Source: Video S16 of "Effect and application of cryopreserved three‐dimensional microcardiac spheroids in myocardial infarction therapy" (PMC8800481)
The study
The authors make cardiomyocytes from human pluripotent stem cells, enrich them using the surface protein CD71, and compare ways of culturing, freezing, storing and transplanting them, including in a rat model of myocardial infarction.

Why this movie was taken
It appears to belong to the set of live images (S14 to S17) that accompanies the work on plating single cardiomyocytes in a special culture dish before later use. The caption gives only the video number, so this match rests on the text and the frames; the exact cell batch is not stated, but the cells are probably human iPSC-derived cardiomyocytes. The view is one greyscale transmitted-light field with no visible fluorescent marker. Dark bars divide the field into a grid of square compartments, about three by three of them complete, with cells inside. No treatment label, clock or scale bar is visible in the frames supplied; frame interval and total duration are not given.

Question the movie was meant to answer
How do the plated cells behave over time within each compartment, and how similar are the compartments to one another?

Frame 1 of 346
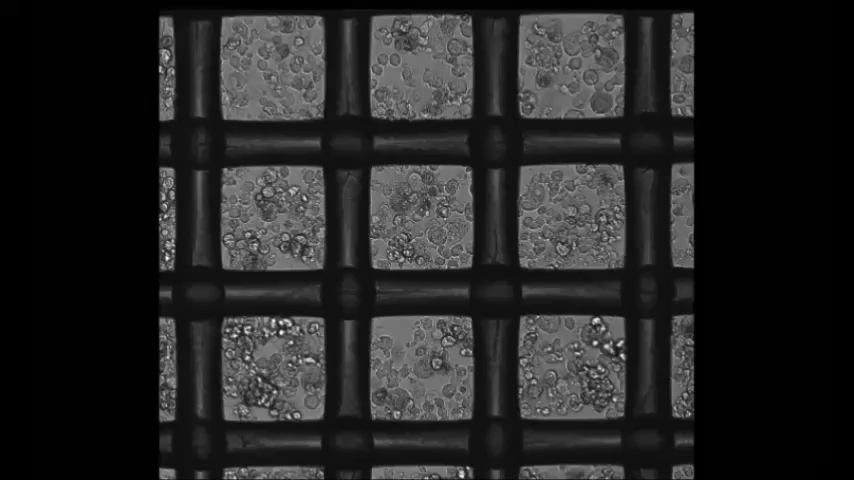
These cells are probably cardiomyocytes derived from human iPSCs, dissociated into single cells and confined in square compartments whose walls limit which neighbours they can meet. A cardiomyocyte freed from its neighbours loses its junctions and rounds up as its actin and myofibrils pull inward. From other work, such cells recover either by gripping the substrate through integrins and spreading, or, where adhesion to the dish is weak, by binding each other through N-cadherin, compacting into aggregates and coupling electrically through gap junctions so that they can beat together. The movie can show which route these cells take, and whether every compartment takes it.

At the start the cells look freshly plated: most are separate and round, with no elongated processes or continuous sheet between them. Some lie as low-contrast discs, while others pile into highly refractile clumps, especially in the lower-left and lower-right compartments; these may be early cell-cell contacts, incomplete dissociation or simply uneven settling. A few larger, granular bodies could be flattened cells or small groups, and some debris or dying cells are probably mixed in. Loading is already unequal, so compartments may diverge through cell density alone. Beating and viability cannot be judged from one still.

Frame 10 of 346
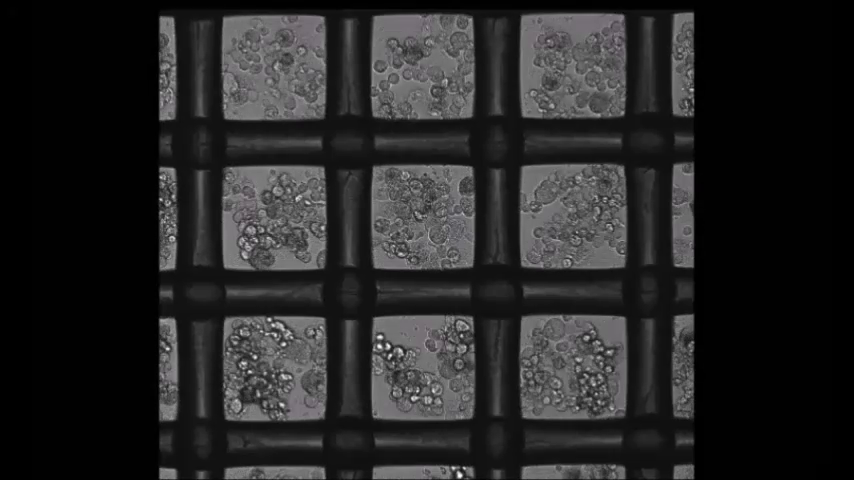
The cells are starting to gather with one another rather than spread on the dish, which so far favours the cell-cell route. In most compartments, scattered round cells now lie in loose chains and clumps with clearer floor between them, most obviously in the centre-left and centre-right compartments. Individual outlines remain distinct, so these are contacts, not yet compacted tissue. Weakly held cells probably drift or roll into each other and stick, with N-cadherin and cortical actin then holding and tightening the contacts; settling or fluid movement could produce the same early gathering.

The lower-middle compartment changes most: a string of refractile cells appears beside its left wall and a clump brightens below, within a single image step. Pale cells already lay in much of this area and the covered floor does not increase, so most of the string is probably those cells rounding up and piling on one another, although a few could have slid off the wall. The sparser upper-left compartment still holds mostly small groups, consistent with fewer encounters where cells are fewer.

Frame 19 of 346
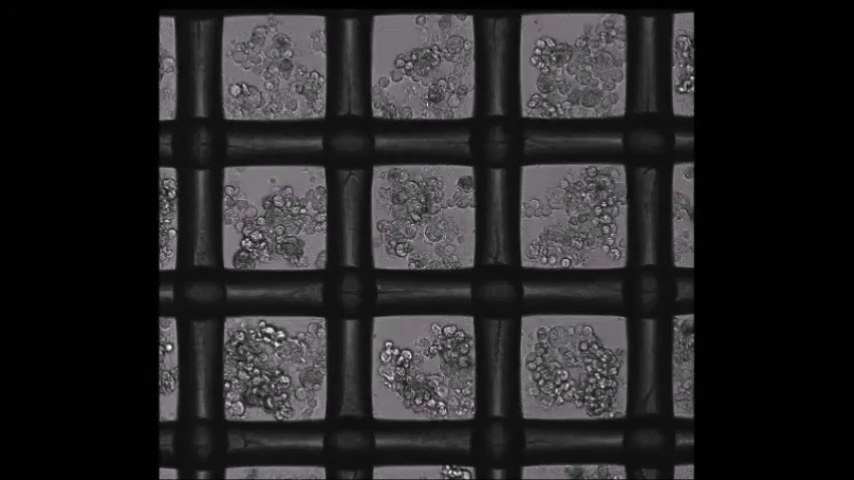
The cells are now joining into larger groups that move as units, which strengthens the cell-cell route. In the lower-middle compartment, the string of refractile cells leaves the wall and its clump stretches into a continuous band reaching toward the neighbouring group. In the upper-middle compartment, scattered cells draw into a tighter central cluster, while in the lower-right one they form a curved, linked network and the margins clear.

Strings that shift without scattering imply that contacts between cells now hold better than their grip on the floor, probably through cadherins, with cortical actomyosin shortening the chains. The gathering runs inward from different sides in different compartments, which argues against one uniform flow, although local currents or settling could still contribute.

Single cells remain distinct, so compaction is early, and no clear spreading is visible. The crowded lower-left compartment rearranges little, perhaps because its cells already touch; compartments share a direction but not a pace.

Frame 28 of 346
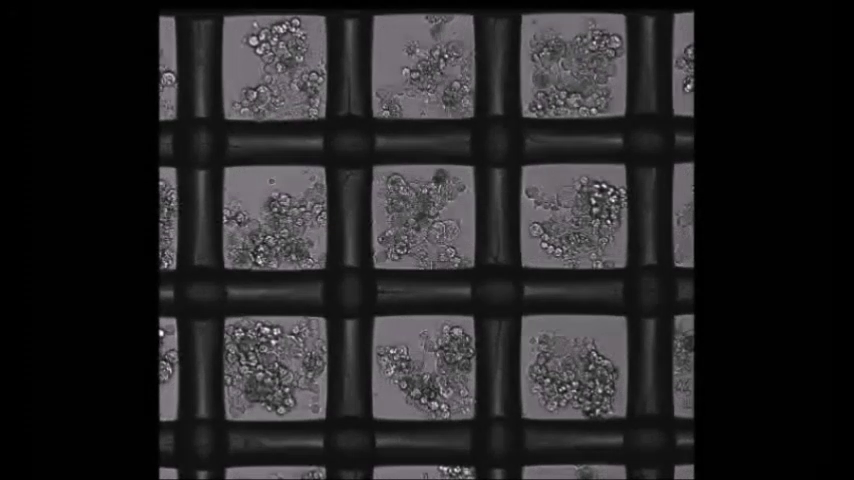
The cells keep pulling their loose networks inward, and contacts now seem to carry traction between groups. In the central compartment, the dark, granular body and its neighbours leave the side wall and draw in toward the main mass, still joined by a bridge of cells, which fits cadherin-linked cells shortening through actomyosin better than passive drift. In the lower-right compartment, the open middle of the curved network fills as its arms close and the upper margin clears; the upper-right group also withdraws from its side wall.

The upper-left cells, sparse before, now form a tight cluster linked to those below, so lower density delayed gathering without preventing it. This cluster and the centre-right clump turn more refractile, probably because cells round up and climb over each other, though a focus change could contribute.

Compartments still differ: the lower-middle cells keep a gap between two arms, and the crowded lower-left mass changes little. Most cells remain individually distinct, so compaction is incomplete.

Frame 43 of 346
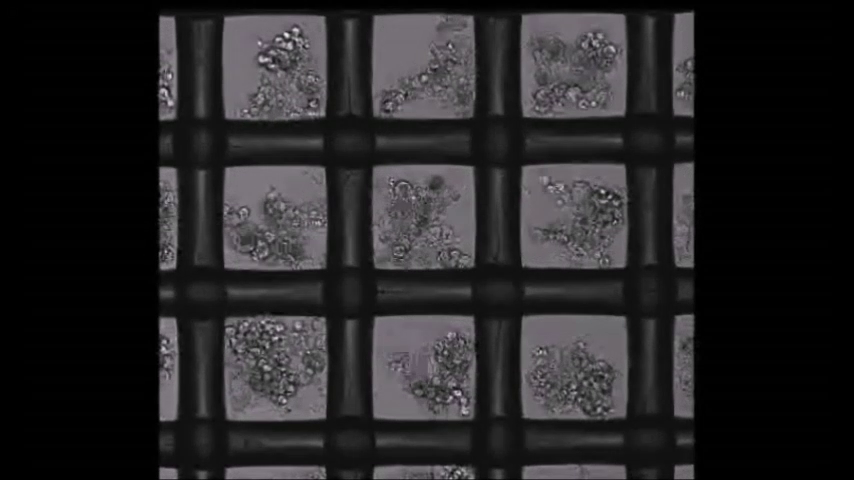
The cells are now shortening their chains into denser masses, so cell-cell contacts increasingly carry tension. In the upper-middle compartment, the separate corner group joins the central cluster as a continuous diagonal band, clearing the floor beside it. In the centre-right one, the curved lower chain is drawn back toward the main mass, and in the lower-middle one the left arm withdraws from its wall. A likely mechanism is cadherin-linked actomyosin reeling in cells that grip the floor weakly. Smearing from compression hides the gap between the lower-middle arms, so their fusion cannot be claimed.

Several of these groups, including the upper-left cluster, shift toward the same side, which weakens my earlier argument against a shared flow; the upper-right and lower-right masses do not clearly follow, so drift alone explains it poorly. The crowded lower-left cells still contract little, and the upper-right cells remain in separate clumps, so pace continues to differ between compartments.

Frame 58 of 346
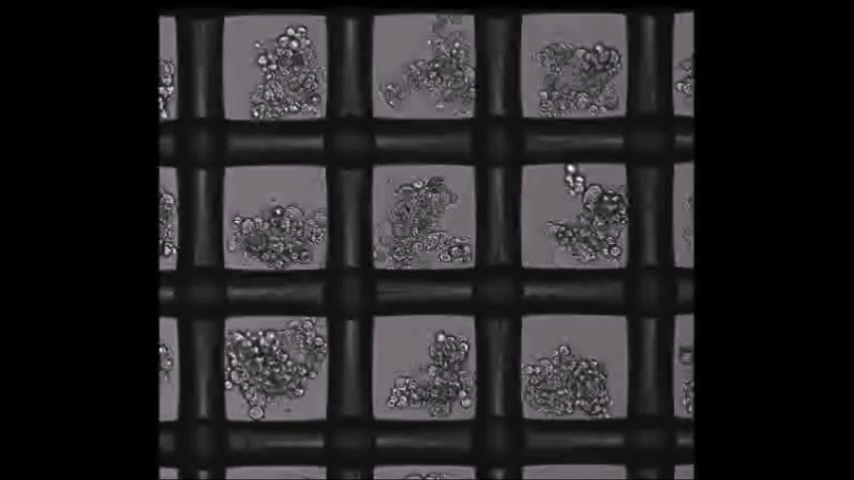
The cells are now merging neighbouring groups into shared masses, probably because cadherin contacts form wherever two groups touch and cortical actomyosin then shortens the join. In the lower-middle compartment, the left arm slides steadily down and inward until it meets the foot of the main mass, making one L-shaped aggregate and closing the gap I could not judge before. The outlying cells on the centre-left compartment's wall side are absorbed into a compact mound, and the upper-right clumps are now linked.

The crowded lower-left cells, until now the slowest, withdraw from the floor along their lower margin, so crowding seems to have delayed contraction rather than blocked it; a sharper image here exaggerates how abruptly that floor clears.

Not every cell moves inward: beside the centre-right mass, a short chain of refractile, rounded cells swings toward the upper wall, probably tethered at its base and weakly held to the floor. Individual outlines persist, so compaction remains incomplete.

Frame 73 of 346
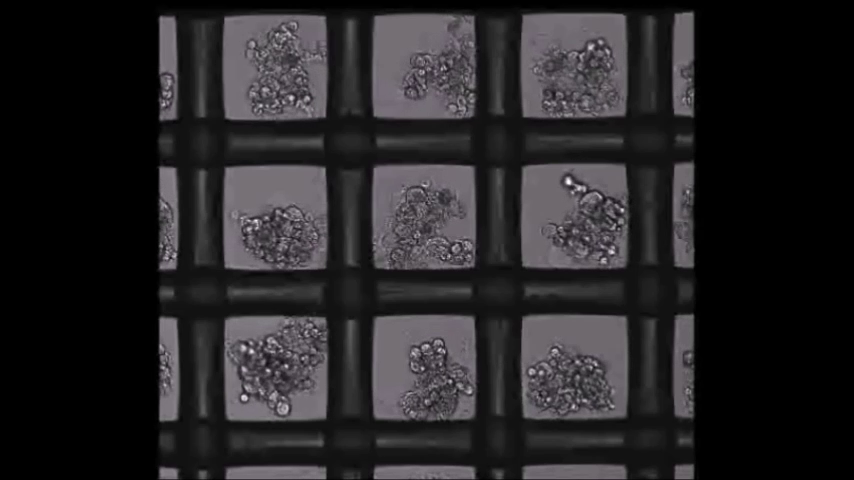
The cells are now rounding their irregular aggregates into compact lobes, as expected when cadherin adhesion and cortical tension make a cell group minimise its exposed surface, rather like a liquid drop. In the lower-middle compartment, the left arm is steadily drawn into the base while the upper arm gathers into a smooth-edged head, so the L becomes two lobes joined at a neck. The upper-middle cells reel in their trailing group, which ends as a rounded lobe on the main mass, and the centre-left mound tightens from both sides.

The lower-left cells now peel away from their side wall, while the lower-middle head moves the opposite way; this supports local contraction over a shared flow. The centre-right chain, which had swung outward, comes away from the upper wall without shortening: the mass at its base moves inward and the chain starts to tip over, consistent with a tether.

The central and upper-right groups remain looser and change less. Single-cell outlines persist, and neither spreading nor beating can be established here.

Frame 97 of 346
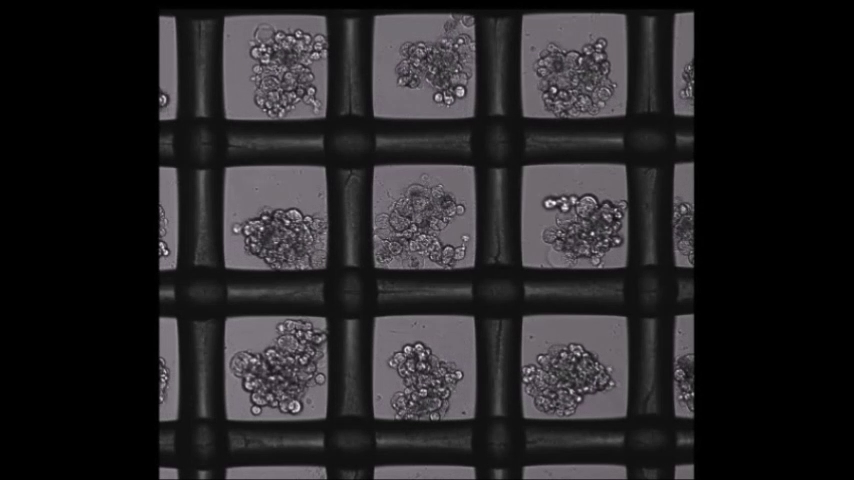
The cells are now consolidating joined groups, probably as new cadherin contacts widen the bridges between them and cortical tension draws them together. The upper-right cells, until now slow, close their gaps into one bounded mass. The lower-middle head leans toward the opposite wall while its neck fills with cells, making one thicker column. The upper-middle mass pulls away from its side wall, leaving a few cells in the corner.

The centre-right chain swings down from the upper wall until it lies almost level, mostly in the second half of this interval, and keeps its length. It therefore pivots on its base like a flexible tether instead of being reeled in.

Large, pale, thin-edged spheres now stand out on the upper-left and lower-left masses. They are probably swollen or blebbing cells, possibly dying, though sharper imaging helps reveal them. The central group stays loose, and single-cell outlines persist, so compaction remains uneven and incomplete.

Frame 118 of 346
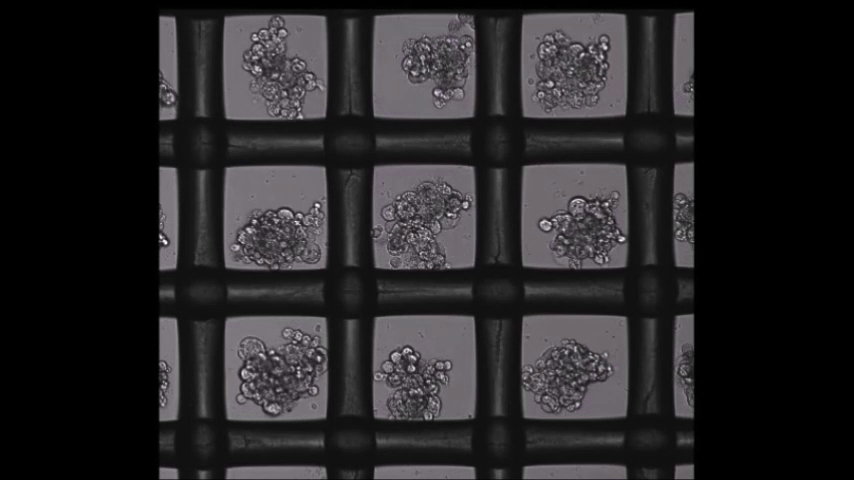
The cells are now laying their side chains against the masses or drawing them in, probably as cadherin contacts multiply along each chain and cortical tension pulls it closer. The centre-right chain, which had only pivoted before, tips further down until its inner cells lie along the flank and mainly its rounded end cell stands proud. That end cell stays about as far from the chain's base as before, so the chain is folded onto the mass, not reeled in. In the lower-left compartment the upper arm folds toward the body, leaving a short chain, and loose cells along the margin settle against a rounder mass.

The central group, until now the loosest, finally contracts: its lower arm leaves the corner and gathers beneath the upper lobe.

Compaction is not one-way, however. The upper-left mass swings its upper lobe away from the wall and stretches into two lobes with a waist, perhaps because uneven tension or weak floor grip lets them slide. Short chains also project from the centre-left and lower-middle masses. The pale sphere on the upper-left mass vanishes midway, having burst, detached or moved out of view, while the lower-left one persists, so its fate remains uncertain. The lower-right mass changes little.

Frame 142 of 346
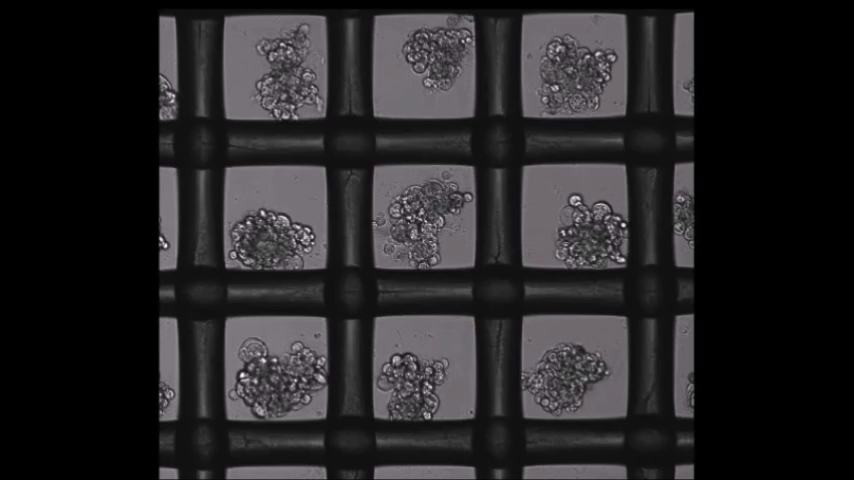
The cells are now drawing remaining side chains into their masses, probably by the same cadherin adhesion and cortical tension. The centre-left cells show it best: their projecting chain folds down, shortens and becomes a blunt shoulder on a smooth mound with rounded cells at its rim. The trailing upper-middle lobe also retracts, leaving a compact wedge, and the short lower-left and lower-middle chains draw closer in.

The centre-right mass mostly turns as a unit: its projecting end cell and a neighbouring large sphere both swing round its upper edge, most abruptly near the end. It probably rolls on weak floor grip, so this cell's new position need not mean outward migration.

The upper-left cells keep their waist, while the upper-right mass develops a notch between its upper lobes, so rounding remains uneven. Several cells stay outside the central group, perhaps damaged or poorly adhesive. The pale lower-left sphere persists throughout, which argues against rapid bursting there but does not establish its viability.

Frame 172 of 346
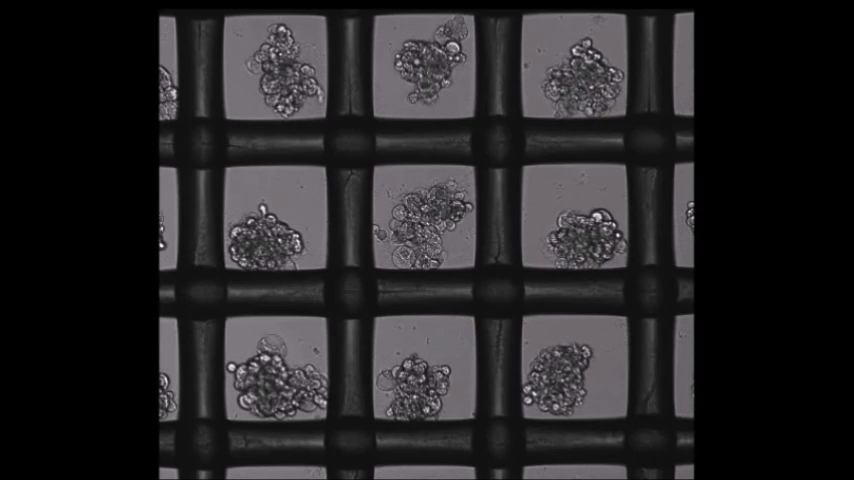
The cells now diverge in appearance: most masses keep rounding, while the central group keeps its lobed outline but turns paler. Large, pale, granular spheres emerge in its lower part, one of them conspicuous well before the rest; these are probably cells swelling as ion and volume control fails, which would weaken cortical tension and adhesion. The group's bright, refractile cells, however, dull within a single image step together with loose cells lying beside it, while the other compartments keep their contrast, so a shift of this whole group to another height explains that loss better than sudden swelling. Thin, pale spheres also stand out on the upper-left and lower-middle masses, and the lower-left one persists but fades.

Elsewhere, the centre-right end cell stays proud for most of the interval, then folds quickly onto the mass, leaving a smoother cap. The upper-right notch gives way to a single peak, and the lower-right mass turns its side lobe upward and draws in its tail, so tissue-like remodelling continues with rolling. The upper-middle mass leaves its wall, but a pale corner group remains joined to it. Thus neighbouring compartments can differ in appearance, and perhaps in cell condition, as well as pace.

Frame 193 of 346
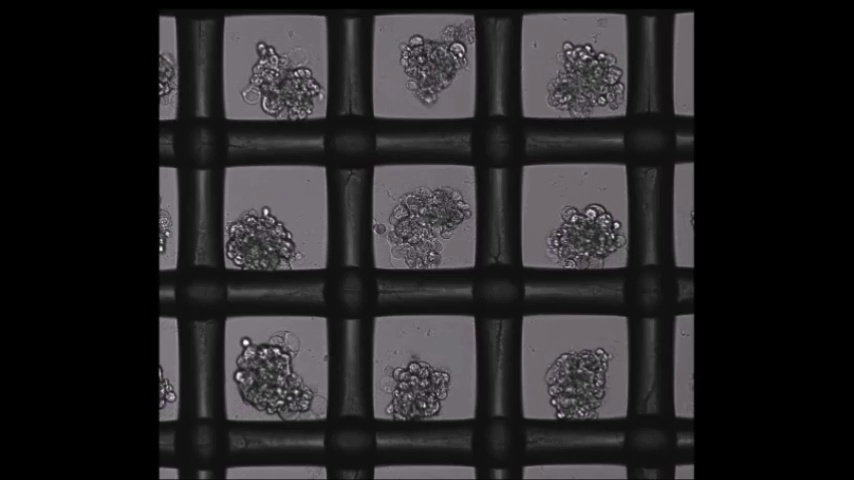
The cells are still tightening their aggregates, probably through cadherin adhesion and cortical tension, while weak floor grip lets whole masses turn. In the lower-left compartment, the side arm leaves its wall and is drawn into an upright body, fastest near the end. The large pale sphere moves from the crown to the flank with this turn, so it is probably attached to the mass. The lower-middle cells fold their side projections into a rounder mound, and the upper-right peak broadens into a blunt top. The lower-right mass slides away from one side wall, then settles toward the lower wall, largely keeping its size.

Rounding is not universal: the upper-left lobes bend into a sharper elbow, with pale spheres on both sides. In the central group, the upper lobe gathers slightly, but the lower granular spheres become fainter and less distinct. Their persistence rules out a momentary focus slip but not cells resting at another height, so swollen, failing cells remain only a likely reading, with viability untested. The upper-middle corner cells, also pale, shift farther into the corner as their bridge thins, suggesting a weak join.

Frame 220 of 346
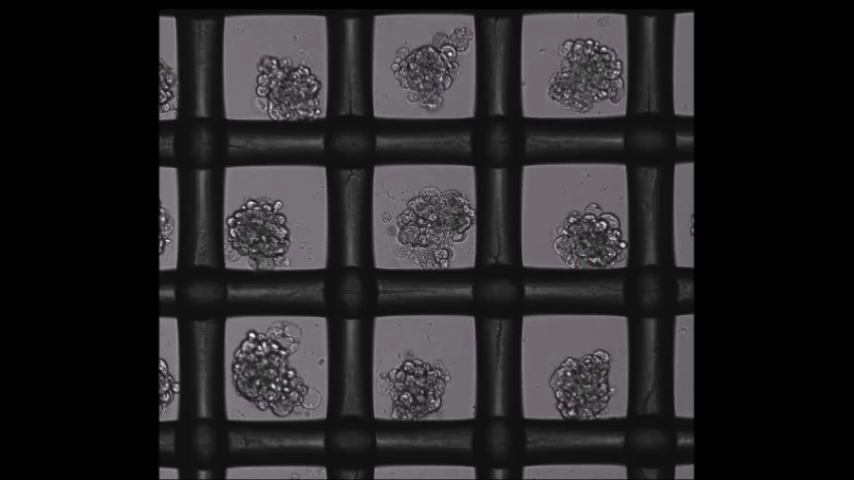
The cells are still compacting, and their pale, swollen neighbours increasingly lie outside the rounded bodies. Probably cells with working cadherin contacts and cortical tension cohere, while weakly adhesive, failing cells are left at the surface. In the centre-left compartment, the mass draws up from the lower wall into a near-sphere, leaving pale cells beneath it; its projecting crown cell moves to the shoulder, so the mass also turns. The upper-middle wedge becomes a rounder, dense body with spherical cells at its rim, still joined to the pale corner group.

The central group's upper part gathers too, while the cells below become an indistinct granular remnant.

The upper-left elbow holds, then folds abruptly into one mass near the end, as if resistance suddenly gave way. Rounding remains uneven: the lower-left mass bends into a crescent with pale spheres at both ends, and the upper-right one develops a side notch.

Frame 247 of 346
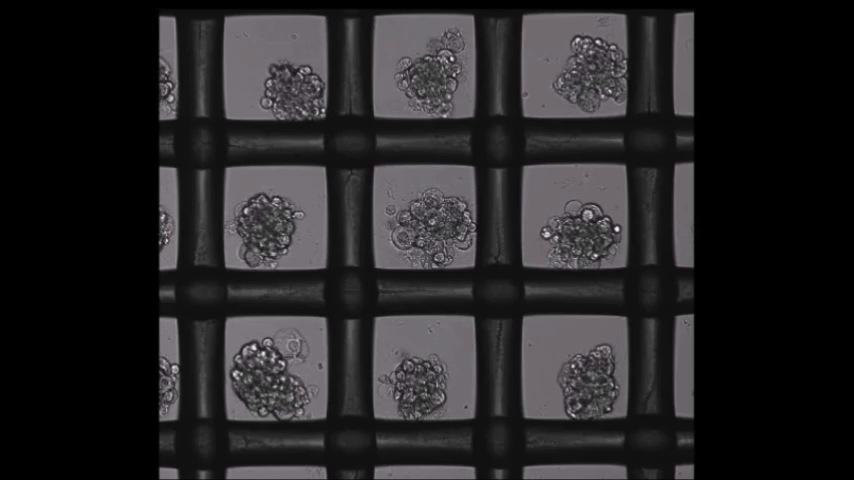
The cells now hold their compact masses, while pale, swollen bodies at the surface change fastest, probably because failing cells lose volume control and cortical support as their neighbours stay bound. In the lower-left compartment, the pale sphere at the lower tip persists, then vanishes within a few frames, suggesting rupture or detachment. At the upper tip, overlapping pale spheres come to share one large outline with internal partitions, later a ring; blebs may have merged, or a vacuolated cell may have turned.

The central group bulges outward in large, thin-edged spheres, clearest late on the side facing the centre-left mass, so the gathering I noted there has not continued. The centre-right mass broadens as its rim cells enlarge or protrude, so loosening may not be confined to the central group.

Elsewhere cohesion holds: the folded upper-left mass stays rounded, and the centre-left mass slides off its side wall intact. The lower-right mass also shifts sideways and narrows, perhaps by turning.

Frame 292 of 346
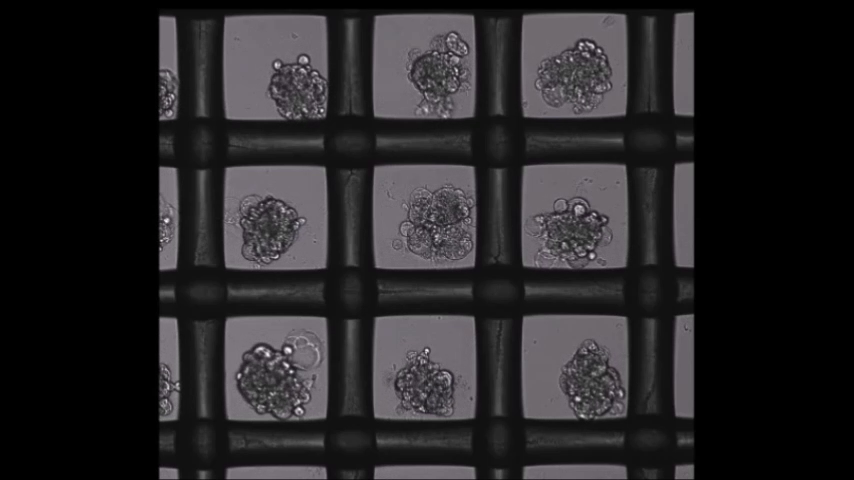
The cells are compacting further, while thin-walled, pale bodies keep changing at their surfaces. The lower-left crescent fills its inner curve and becomes one ovoid mass, probably as cadherin contacts and cortical tension close the bend. Its large pale outline persists while its inner partitions change from frame to frame; a balloon-like bleb or vacuolated cell turning on the mass would fit better than rapid rupture.

The upper-left body smooths, but two refractile cells rise from its crown and stay attached, perhaps squeezed out by compaction. Beneath the upper-middle body, a loose granular tail emerges late, suggesting that weakly adherent or damaged cells are being left behind.

The centre-right mass gains pale spheres on its flanks, supporting wider surface swelling. The central group, however, draws into broad, rounded lobes late, so loosening there was not irreversible; some lobes look too large for ordinary single cells, so fused blebs or small multicellular clusters are alternatives to swollen cells. The upper-right mass presses against its side wall, then quickly slides or turns away largely intact.

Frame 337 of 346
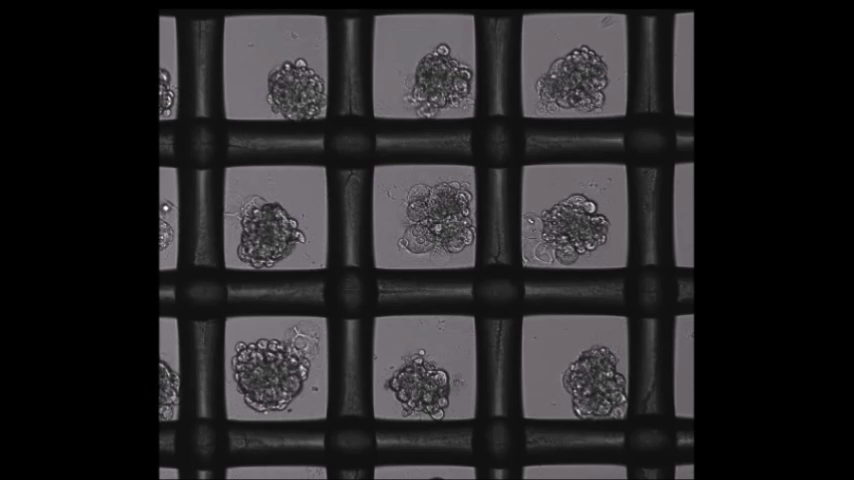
The cells now mostly hold near-round bodies, probably because cadherin adhesion and cortical tension keep smoothing a mass that barely grips the floor, but turning explains part of the change. The lower-left ovoid drops against the lower wall, then tumbles and lifts off about midway: between two successive images its refractile crown cell goes out of view and a near-circular face rimmed by evenly rounded cells appears, so it probably shows another side and has not suddenly compacted. As this movement starts, its pale balloon shortens from about four to three cell diameters, through partial deflation or turning. Late on, the outline turns ragged around a Y-shaped inner wall, like the partition between joined bubbles, but its overall size holds, so rupture is not shown.

The upper-middle cells fold their large projection onto the body and their granular tail stays attached, so my earlier idea that those cells were being left behind was premature. Likewise, one of the two upper-left crown cells sinks toward the outline, weakening the squeezed-out reading.

The centre-right mass collects thin-walled spheres along one side, leaving a denser core; when the mass slides late, they move with it, so they remain attached at the surface. One sphere on the opposite flank disappears. The central lobes persist and one pale lobe enlarges, so this compartment remains the outlier.

